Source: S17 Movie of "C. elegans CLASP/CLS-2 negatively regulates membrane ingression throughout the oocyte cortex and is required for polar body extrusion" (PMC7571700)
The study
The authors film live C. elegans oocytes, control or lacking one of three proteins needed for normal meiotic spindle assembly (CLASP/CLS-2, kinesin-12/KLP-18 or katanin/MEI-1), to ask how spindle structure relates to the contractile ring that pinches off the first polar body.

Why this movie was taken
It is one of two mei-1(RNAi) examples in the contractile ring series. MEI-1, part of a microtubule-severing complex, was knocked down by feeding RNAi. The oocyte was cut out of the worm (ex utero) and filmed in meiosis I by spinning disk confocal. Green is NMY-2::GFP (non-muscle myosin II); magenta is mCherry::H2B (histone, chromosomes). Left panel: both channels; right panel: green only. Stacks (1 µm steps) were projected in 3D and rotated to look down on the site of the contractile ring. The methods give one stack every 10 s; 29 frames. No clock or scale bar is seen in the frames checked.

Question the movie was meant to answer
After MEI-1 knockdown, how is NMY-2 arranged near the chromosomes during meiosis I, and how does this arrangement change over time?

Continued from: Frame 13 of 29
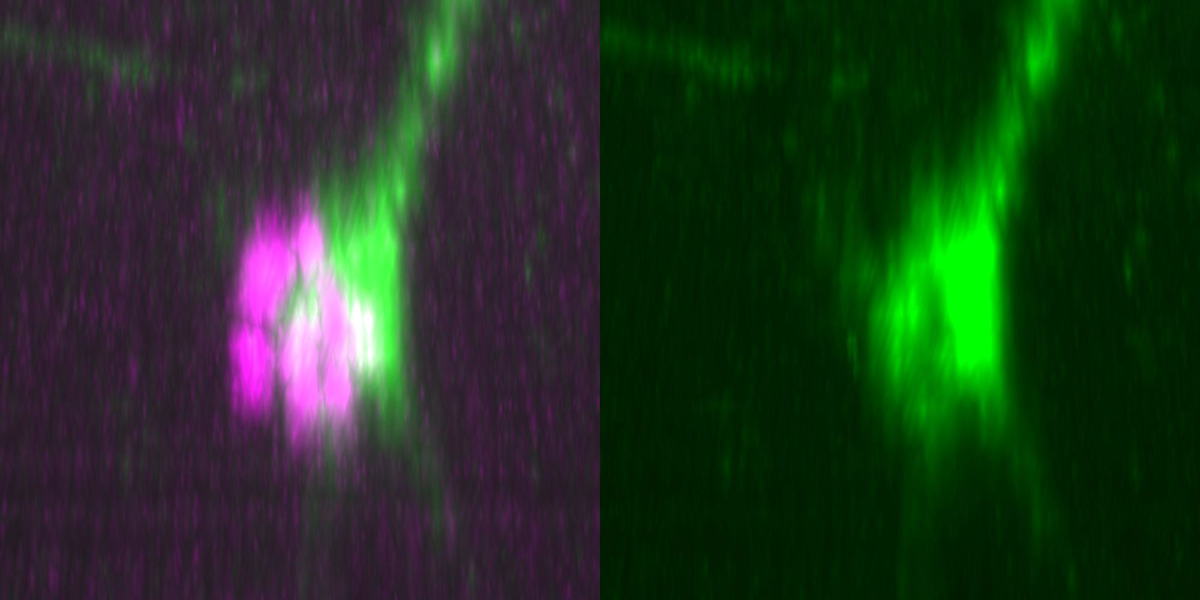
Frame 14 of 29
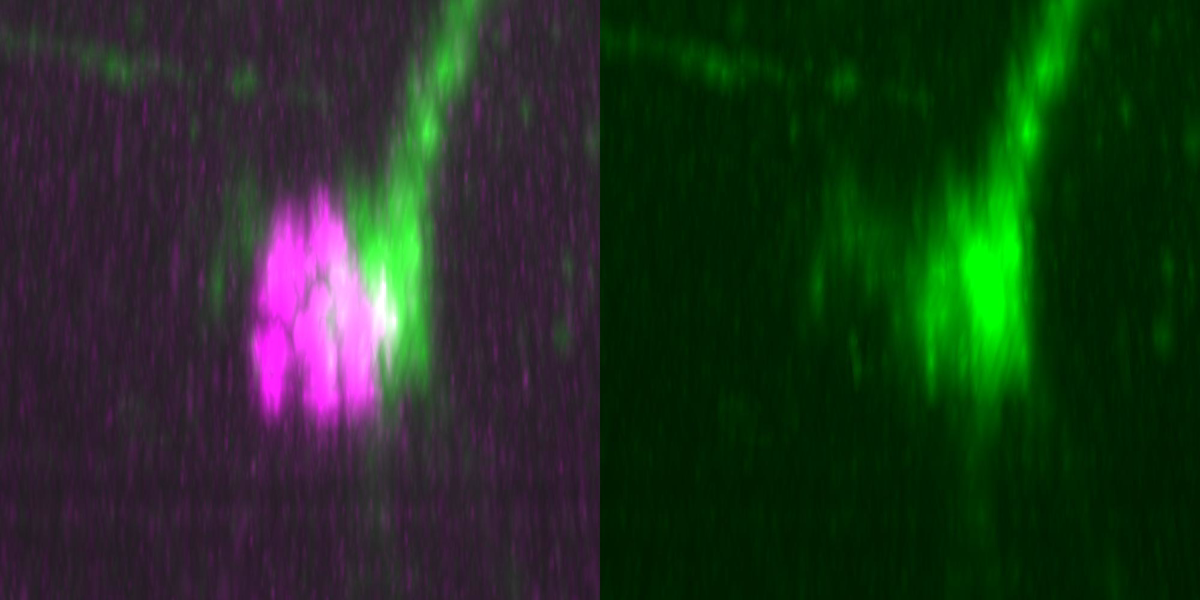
The oocyte is now losing myosin from the strong flank too, so the ring is collapsing into a smaller, dimmer patch rather than staying a focused loop. Over about 10 s the intense NMY-2 core shrinks to about half its area, while the weaker flank fades to thin streaks and sits slightly closer to it. No clear opening remains. Filament disassembly at the end of constriction could cause this, as could loss of RhoA signalling from a failing ring; myosin loss alone does not show that the membrane sealed. The cable running from the strong flank stays bright, arguing against general bleaching.

Patch and chromosomes shift together by a similar amount, but the more distant cortical strands move less, which fits local cortical flow or pull better than whole-oocyte drift. The H2B cluster stays compact, about a third narrower than at the start, with no separated sets. Most of it now projects outside the bright myosin, so the ring does not appear to encircle it, though depth remains hidden.

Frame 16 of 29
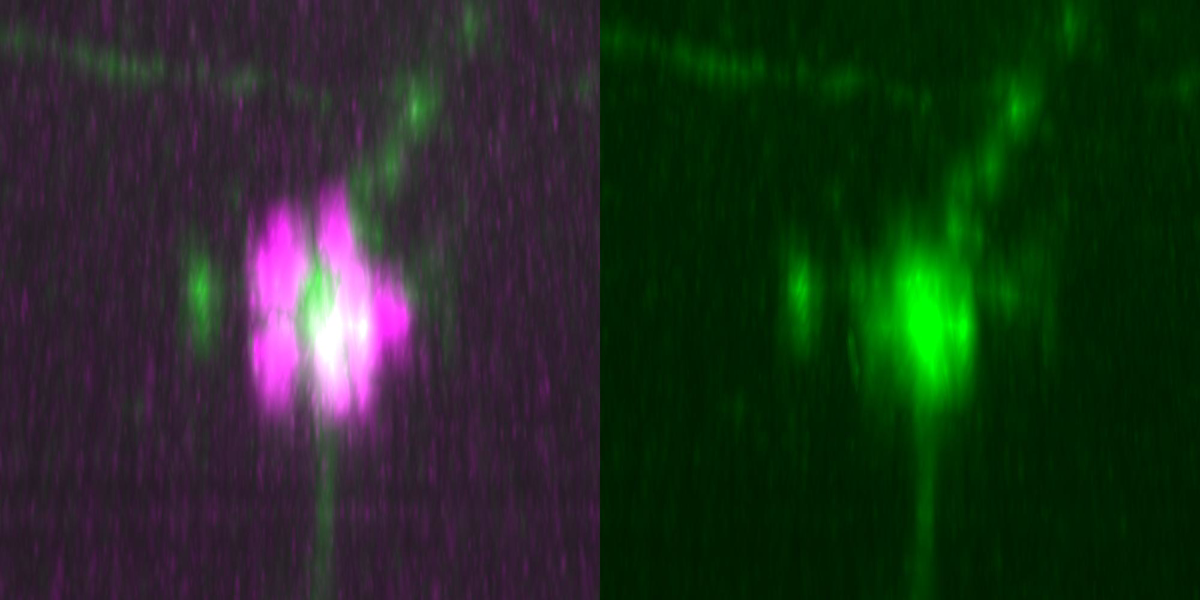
The oocyte's ring has closed down to one compact myosin focus, which now slides across the chromosomes as its link to the neighbouring cortex weakens. Over about 20 s, the NMY-2 focus moves toward the former weak flank by about 40% of the cluster's width. The H2B masses hardly move, and one formerly covered by myosin now projects clear of the focus. This argues against tight attachment, and suggests the focus lies at another depth.

The cable on the strong flank stays bright at first, then dims and breaks into beads, while a thin strand sharpens on the opposite side. The cable's pull was probably released, letting the focus shift, though cortical flow could also move it. The bright core holds its size for the first 10 s and then shrinks as the cable breaks up, and the total area of bright myosin keeps falling, so the focus is becoming compact while still losing myosin.

Small separate NMY-2 patches appear beyond the cluster on both sides; the one on the former weak side brightens while the other soon dims. They may be remnants or new cortical assembly. The chromosomes still show no separated sets, and about half of the cluster projects outside the focus.

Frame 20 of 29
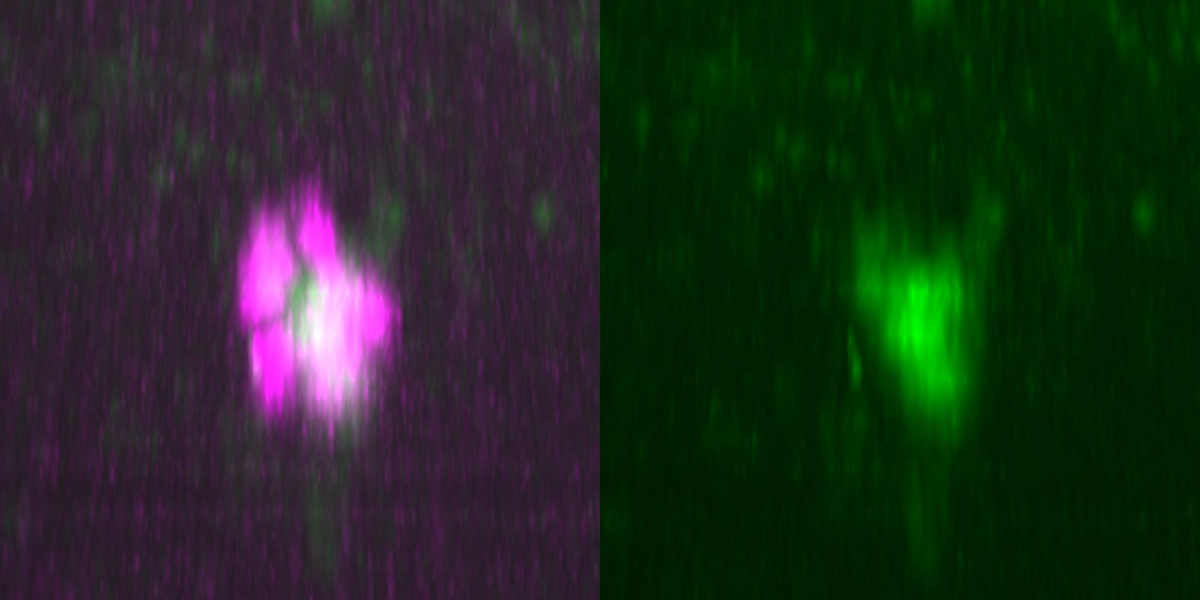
The oocyte is switching off cortical contractility, and the closed ring is loosening rather than tightening further. Over about 40 s, the NMY-2 focus is at its most compact early on, then loses its bright core and spreads into a dimmer wedge, with its broader end reaching over a neighbouring chromosome mass. The strong-flank cable vanishes within the first 10 s, the separate patch on the weak side fades soon after, and the remaining cortical strands weaken or give way to scattered puncta. Such broad loss probably reflects falling RhoA activity and filament disassembly as anaphase contractility ends, though bleaching may contribute.

The focus stops sliding even though the cable has gone, so if release of the cable's pull caused the earlier shift, that tension was already spent. The chromosomes stay in place as one cluster, with no separated sets and only part beneath the myosin. Ring closure has therefore produced no visible partition of the chromosomes; whether the membrane sealed, or will reopen, cannot be seen.

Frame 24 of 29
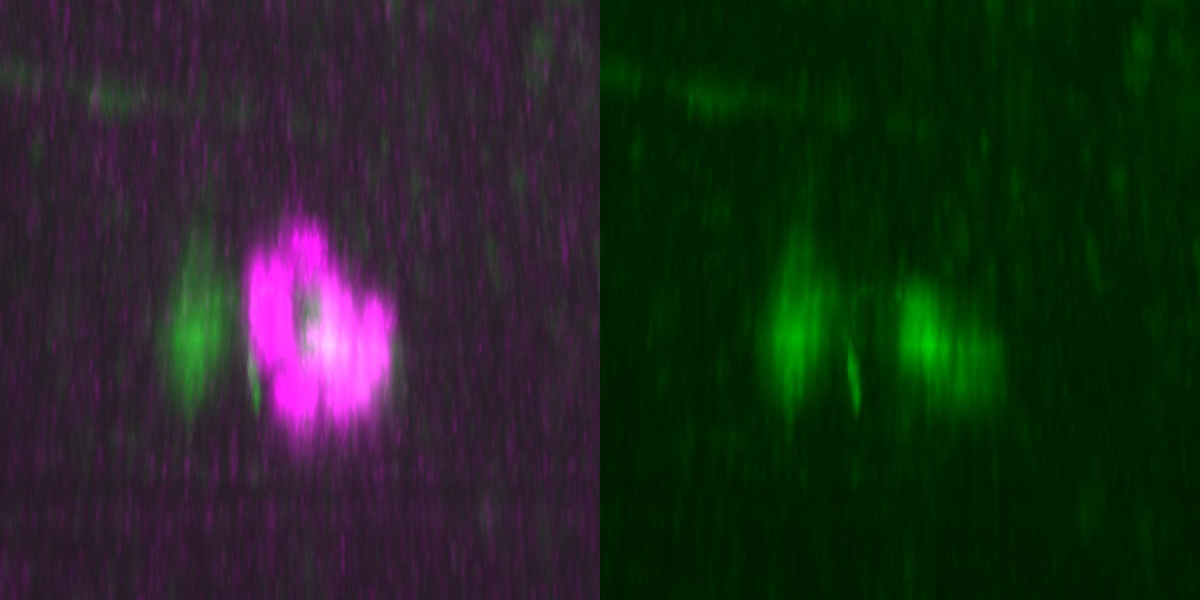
The oocyte has started assembling cortical myosin again, so my frame 20 view that contractility was simply shutting down was too broad. Over about 40 s the old NMY-2 focus shrinks, then dims and stretches along one side of the chromosomes, as expected if its filaments are disassembling. From about halfway, a separate patch appears beyond the opposite side of the cluster. It brightens quickly and moves toward the chromosomes, and a more distant cortical strand also strengthens.

The patch forms across a dim gap, so the focus has probably not just split or spread. New RhoA-driven recruitment fits, with cortical flow carrying the patch inward, but myosin moving in from another depth is also possible. It could be one flank of a reopening ring, although no loop joins it to the focus.

The H2B masses draw together into a more continuous cluster around a small gap, with the nearest lower mass shifting inward. Chromosome clumping or pushing by the cortex could explain this. Two separated sets are still not evident.

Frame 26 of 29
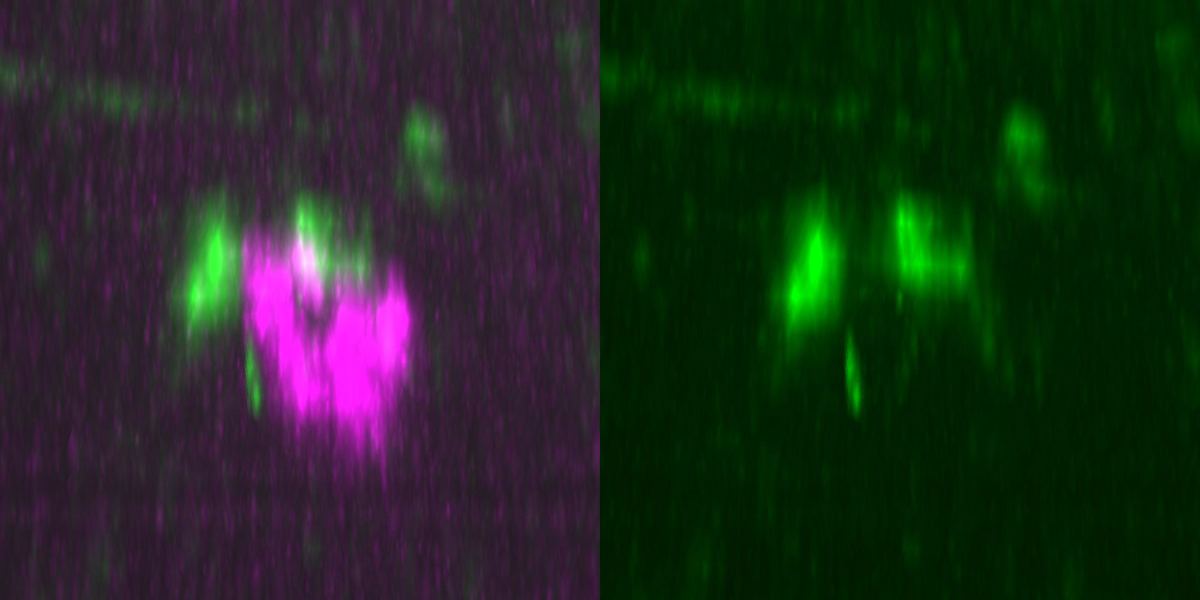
The oocyte is renewing contractility around the chromosomes, and myosin at the old focus brightens again. Over about 20 s the newer NMY-2 patch brightens, tightens into a slanted bar and moves closer to the old focus. That focus brightens too, mainly in the second step, and sharpens into an angular band with a faint tail; because the band also shifts markedly, it may be partly newly assembled myosin rather than the old focus itself. The dark gap between bar and band narrows but is not bridged, so they could be two flanks of a reopened ring or separate patches drawn together by cortical flow. A third, dimmer patch appears farther out, which favours broader RhoA-driven recruitment.

Both main patches shift the same way while most of the chromatin moves slightly the opposite way. Much of the H2B that overlapped the old focus is now clear of it. This argues against firm attachment; contraction may be displacing the chromosomes, or the two lie at different depths. The distant cortical strand barely moves, so whole-oocyte drift is unlikely. The H2B cluster opens into a notch beside the myosin and widens by about an eighth, but remains one mass, without two segregated sets.

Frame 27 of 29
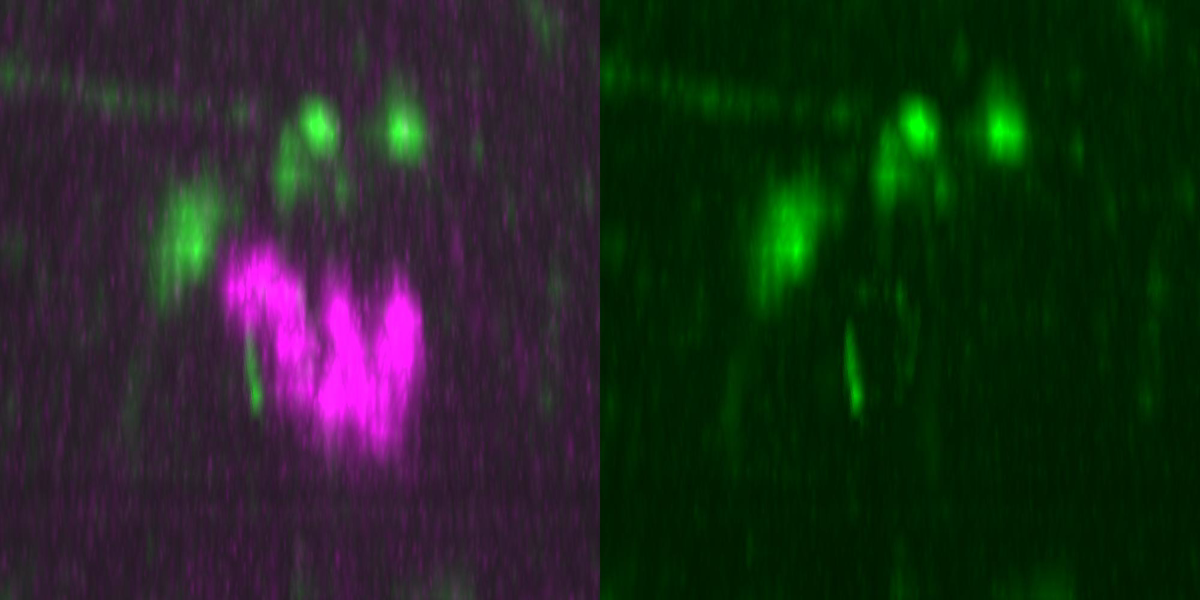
The oocyte's renewed myosin now moves away from the chromosomes instead of closing around them, either because a furrow beside them is opening out or because contraction is centred on cortex farther off. In about 10 s the old NMY-2 focus shifts outward and breaks up into a bright round spot trailing two dimmer lobes; the spot could instead be newly assembled myosin. The slanted bar also retreats, broadening and dimming, while the third patch compacts, brightens and draws toward the spot. Local contraction and flow toward these outer patches, relaxation of the cortex nearer the chromosomes and fresh RhoA-driven recruitment would all fit. The bar and focus no longer approach each other and no loop joins them, so if they were flanks of a reopened ring, that ring is not closing.

The chromosomes shift slightly the opposite way and now lie clear of the main patches, further evidence against firm attachment. The distant strand stays nearly still, so drift is unlikely. The H2B cluster widens by roughly a sixth and loosens into lobes with deeper notches, perhaps relaxing as confinement falls, or rotating, but shows no two segregated sets.

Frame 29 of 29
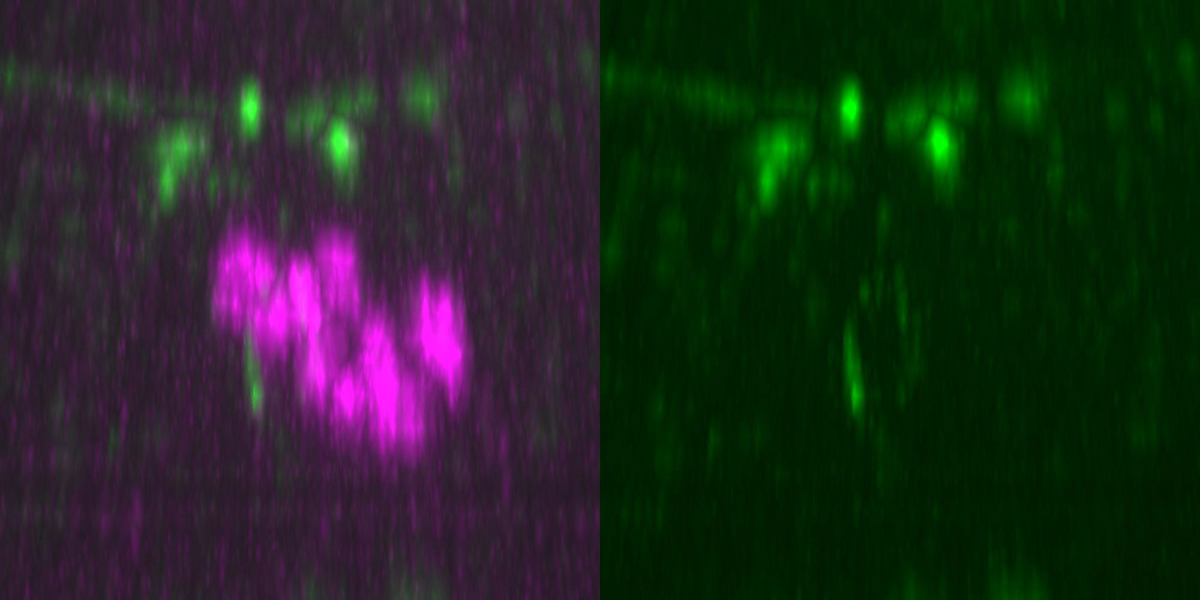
The oocyte's renewed myosin gathers into a line of cortical foci on one side of the chromosomes instead of building another ring around them. Over about 20 s the slanted NMY-2 bar thins and retreats, briefly lining up with the other patches in a broken arc that meets the distant strand. The arc then breaks into separate spots, two of them compact and bright. Flow toward that strand, local contraction and continued turnover would all fit, as would a furrow flattening back into the surface.

The chromosomes spread as the myosin withdraws: the H2B cluster widens by roughly a quarter and is now wider than at the start, individual masses become distinct, and one moves out across a clear gap. This lone mass is not a segregated set. Loss of confinement as a furrow regresses, or weak spindle organisation, could explain the scatter.

The faint oval seen at the start is uncovered again, with the thin streak as one side. It has kept the same lateral place while the ring and chromosomes moved past it, so it is not a contractile ring and probably not part of the oocyte's cortex. The main ring closed, yet no chromosome partition is visible; membrane sealing remains unknown.

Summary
To make a polar body, a worm oocyte normally assembles actin and NMY-2 into a cortical ring over the anaphase spindle, constricts it between the separating chromosomes (PMC10569601) and pinches one set off. In this MEI-1-depleted oocyte the ring assembled and constricted without visible segregation, and its myosin did not persist.

At 0–30 s, NMY-2 lay in patches around a myosin-poor zone over the chromosomes, then gathered into a strong band on one flank. By about 60 s, two flanks, a cap and a dim far end nearly surrounded the cluster. Closing speed rose by about 40% to a peak at 70–80 s and then fell; because the opening was shrinking, the fraction lost per 10 s still climbed from about a tenth to roughly 40% by 90 s. A small opening remained at 110 s. By about 150 s the ring was one compact focus, beside or over part of the chromatin, and was already losing myosin. It loosened and dimmed by 190 s as neighbouring cortical myosin faded. From about 210 s, new patches formed, drew near the old focus, then moved away as scattered foci by 280 s. The chromosome cluster narrowed by about a third while the ring closed, then spread to more than its starting width as the myosin withdrew, still without two separated sets.

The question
The movie answers this partly. After MEI-1 knockdown, NMY-2 first forms a broad, uneven ring around the chromosome cluster (frames 4–8). The ring narrows until its opening is smaller than the cluster (frames 9–12), then becomes a compact focus (frames 13–16). It does not persist: it fades (frames 17–24), and later myosin forms separate patches to one side of the chromosomes (frames 24–29). A small faint oval near the chromosomes keeps its lateral place throughout and is not part of this ring.

So a ring can assemble and constrict here. In the companion control movie the ring also closes to a focus, but two chromosome sets move apart on either side of it and bright myosin remains between them. The second mei-1(RNAi) myosin movie repeats the pattern seen here: ring, focus, loss of myosin, spreading chromosomes. The two mei-1(RNAi) membrane movies show furrows that enclose or reach the chromosomes and then regress, leaving them inside the oocyte. A similar regression probably explains the end of this movie, but no membrane marker shows it here. The projection also hides depth, so it cannot show whether the ring passed above or below the chromosomes, or enclosed any. The companion examples are few, so the comparison is qualitative.

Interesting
1. Lopsided closure. One flank was stronger early, but the weaker flank seemed to do most of the late narrowing (frames 9–11). Some of that may be movement of the whole oocyte, since against the chromosomes both flanks moved in. In worm embryos, hindered cortical flow toward the ring is associated with asymmetric closure (PMC10709429). The early difference in myosin is clear; the late asymmetry and its cause are uncertain. Tests: laser-cut each flank, image a RhoA biosensor, and compare control oocytes against a fixed eggshell mark.

2. Renewed myosin after closure. Patches brightened from about frame 22, after the focus dimmed. This could be a second pulse of RhoA activity, myosin at the rim of a regressing furrow, or myosin arriving from another depth. I am moderately sure of the reappearance, unsure of its meaning; the second mei-1(RNAi) myosin movie shows no comparably strong return. Tests: film longer with RhoA and membrane markers, and photobleach patches to separate recruitment from flow.

3. Chromosomes gathering and scattering with the ring. The cluster narrowed as the ring closed, starting before the ring reached it, and spread as the patches withdrew (frames 25–29), yet individual masses slipped past the myosin (frames 11 and 16). This suggests confinement or shared flow rather than firm attachment. The width change is clear, though rotation could add to it; the cause is a guess. Tests: faster, side-on three-dimensional imaging with tubulin and membrane markers, and acute myosin inhibition.

